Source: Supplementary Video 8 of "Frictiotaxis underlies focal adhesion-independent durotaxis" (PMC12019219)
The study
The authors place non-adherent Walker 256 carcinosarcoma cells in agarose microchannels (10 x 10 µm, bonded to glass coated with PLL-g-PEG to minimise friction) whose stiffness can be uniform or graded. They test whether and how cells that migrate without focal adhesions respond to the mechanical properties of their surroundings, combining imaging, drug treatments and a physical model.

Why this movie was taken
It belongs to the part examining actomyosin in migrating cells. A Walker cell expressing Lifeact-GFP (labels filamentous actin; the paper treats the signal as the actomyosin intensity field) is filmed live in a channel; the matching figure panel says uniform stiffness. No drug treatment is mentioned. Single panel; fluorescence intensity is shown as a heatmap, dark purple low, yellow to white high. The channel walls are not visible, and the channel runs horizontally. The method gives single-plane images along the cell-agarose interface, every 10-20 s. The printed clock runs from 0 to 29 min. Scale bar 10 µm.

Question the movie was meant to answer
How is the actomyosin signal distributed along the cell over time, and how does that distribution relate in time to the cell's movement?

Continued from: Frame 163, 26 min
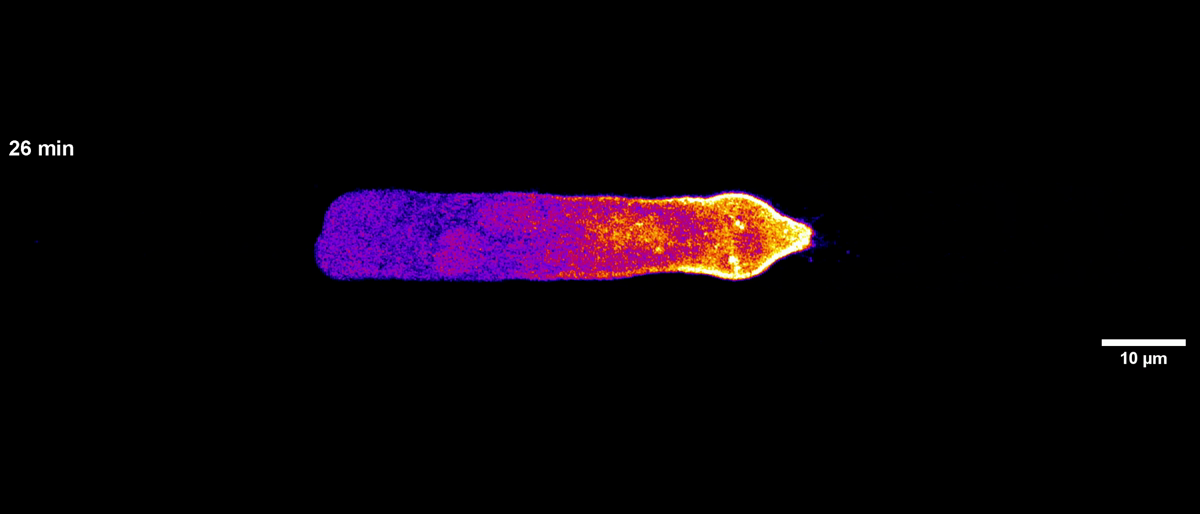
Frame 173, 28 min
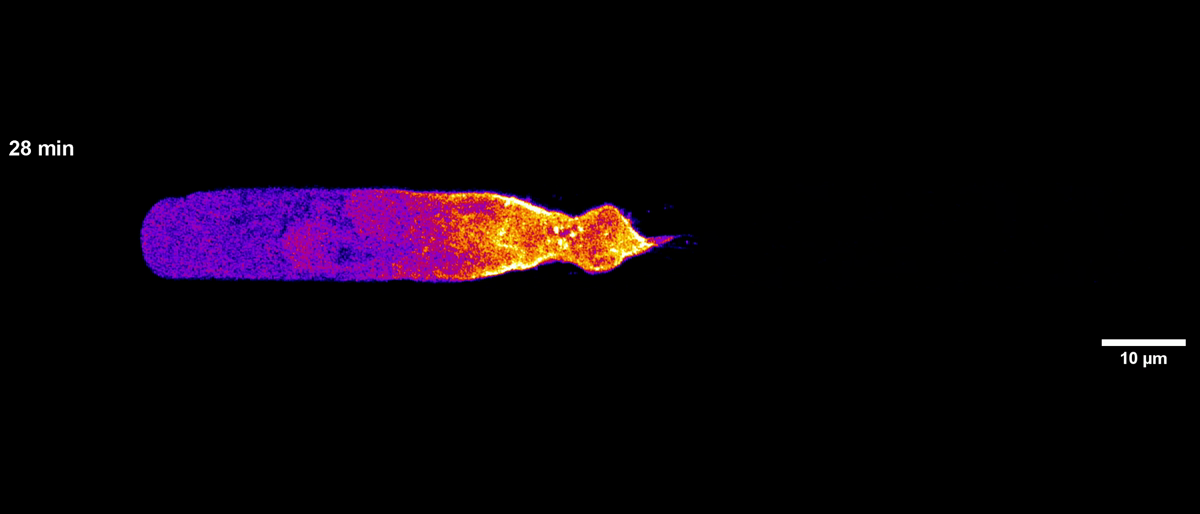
The Walker cell sustains its fast reverse run while a contractile waist deepens near its rear. Both ends gain about 20 µm in under two minutes without a visible pause, about 12 µm/min, so the cell holds its length and a strong rearward F-actin bias that has now stopped steepening.

The shallow neck tightens from about 9 to 5-6 µm, flanked by bright cortex, and, after a brief further rest, travels with the cell, though slower than either end. This argues further against a channel irregularity and fits a contractile ring drifting rearward relative to the cell. The tail lobe behind it shortens and narrows, while the brightest cortex shifts from the pole to the converging flanks ahead of the waist. Maximal F-actin at the very tip is therefore not required for fast movement.

The tip draws out an actin-containing thread, probably a membrane tether or retraction fibre. The sparse-actin front is mostly smooth now; one brief central bulge is absorbed into the advancing cap.

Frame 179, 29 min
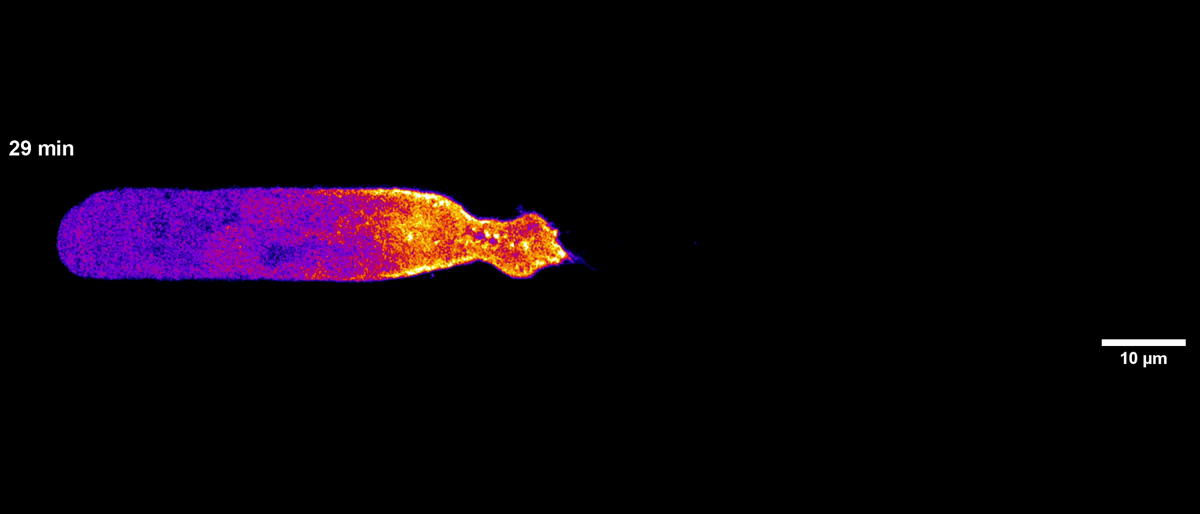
The Walker cell holds its reverse run, perhaps a little below its peak speed: front and rear each gain about 10 µm in one minute without a visible pause, and cell length stays near 60 µm. The F-actin gradient advances almost unchanged relative to the front, so fast movement now coincides with a maintained polarity rather than further steepening. Across the movie, actin redistribution preceded reversal, but cause is not tested.

The waist stays about 5 µm wide and nearly keeps pace, while one flank ahead of it steepens into an abrupt shoulder. Contraction probably remains focused here, near the brightest flanking cortex. Actin-rich puncta beside the waist travel with the cell, so they do not reveal the proposed rearward cortical flow.

The pointed tail becomes a blunter, angular edge. Its threads splay and shorten while a detached speck stays fixed in the channel, suggesting trailing membrane that catches locally and breaks. The sparse-actin front advances smoothly, without clear blebs.

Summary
The Walker cell crawls without focal adhesions by keeping an F-actin-poor front and an F-actin-rich rear. Rear contraction would propel it through rearward cortical flow against the walls; myosin and force are not visible, but during the first run fine F-actin texture near the nucleus stays nearly still in the channel while the cell advances, so that cortex does move rearward relative to the cell. At the start the cell moves at about 5 µm/min with a steep gradient and a tapered tail, slowing to 4 µm/min within four minutes. Between about 7 and 13 min it crawls at roughly 3 µm/min with a flatter gradient, while a waist deepens and relaxes and the rear blebs. From about 14 to 20 min the F-actin band broadens and shifts frontward, the halves become equal in signal, and the cell slows to about 1 µm/min. At about 21 min the old rear expands by blebbing, and by 23 min the front has withdrawn and become the actin-rich end. The cell then runs in reverse, with F-actin concentrating at its new rear and speed reaching 12-13 µm/min at 26-28 min, more than twice the initial speed. At 29 min it resembles a mirror image of its initial form, with a steeper gradient.

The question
The movie answers this largely, for one cell. F-actin is enriched at the rear in both runs; the gradient weakens gradually from the start, vanishes at about 20 min, inverts at about 21 min and steepens until about 27 min. Average signal hardly changes, so F-actin is mainly redistributed. Fast movement coincides with steep gradients, and direction follows their sign, as expected if speed scales with the front-rear difference in contractility [PMC9614430]. At reversal the order is balance of the halves, rear bulging, then front withdrawal, with whole-cell motion turning within about a minute of the balance. Yet speed reaches about 11 µm/min before the gradient is steepest, so movement could also reinforce the gradient. During the slowing itself, neither clearly leads. One cell, one reversal and no perturbation cannot establish cause, and Lifeact in a single plane reports F-actin rather than myosin or force.

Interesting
1. The cell blebs first at its rear, then at its new front during reversal, and that front later becomes smooth. Blebs may help to found a new front where cortex weakens. Moderately sure for this cell. Test: label membrane and ezrin, then laser-ablate rear cortex and ask whether blebs trigger reversal.

2. The neck stays nearly fixed in the channel for part of the reverse run (about 25-27 min), then tightens and travels with the cell. It could be a contractile ring held by wall friction that later slips; F-actin texture in the neck also tends to stay in place, but weakly. Low to moderate confidence, since local wall shape could contribute to the fixed phase. Test: image myosin and cortical speckles, mark the channel walls and vary the coating's friction.

3. The cell reverses without visible rounding up or a change in its surroundings, after its gradient has flattened. Polarity may become unstable at low speed, when weaker flow carries less actomyosin rearward; an unseen obstacle is also possible. Low confidence. Test: record many reversals with flow tracking, and locally inhibit or activate RhoA optogenetically.

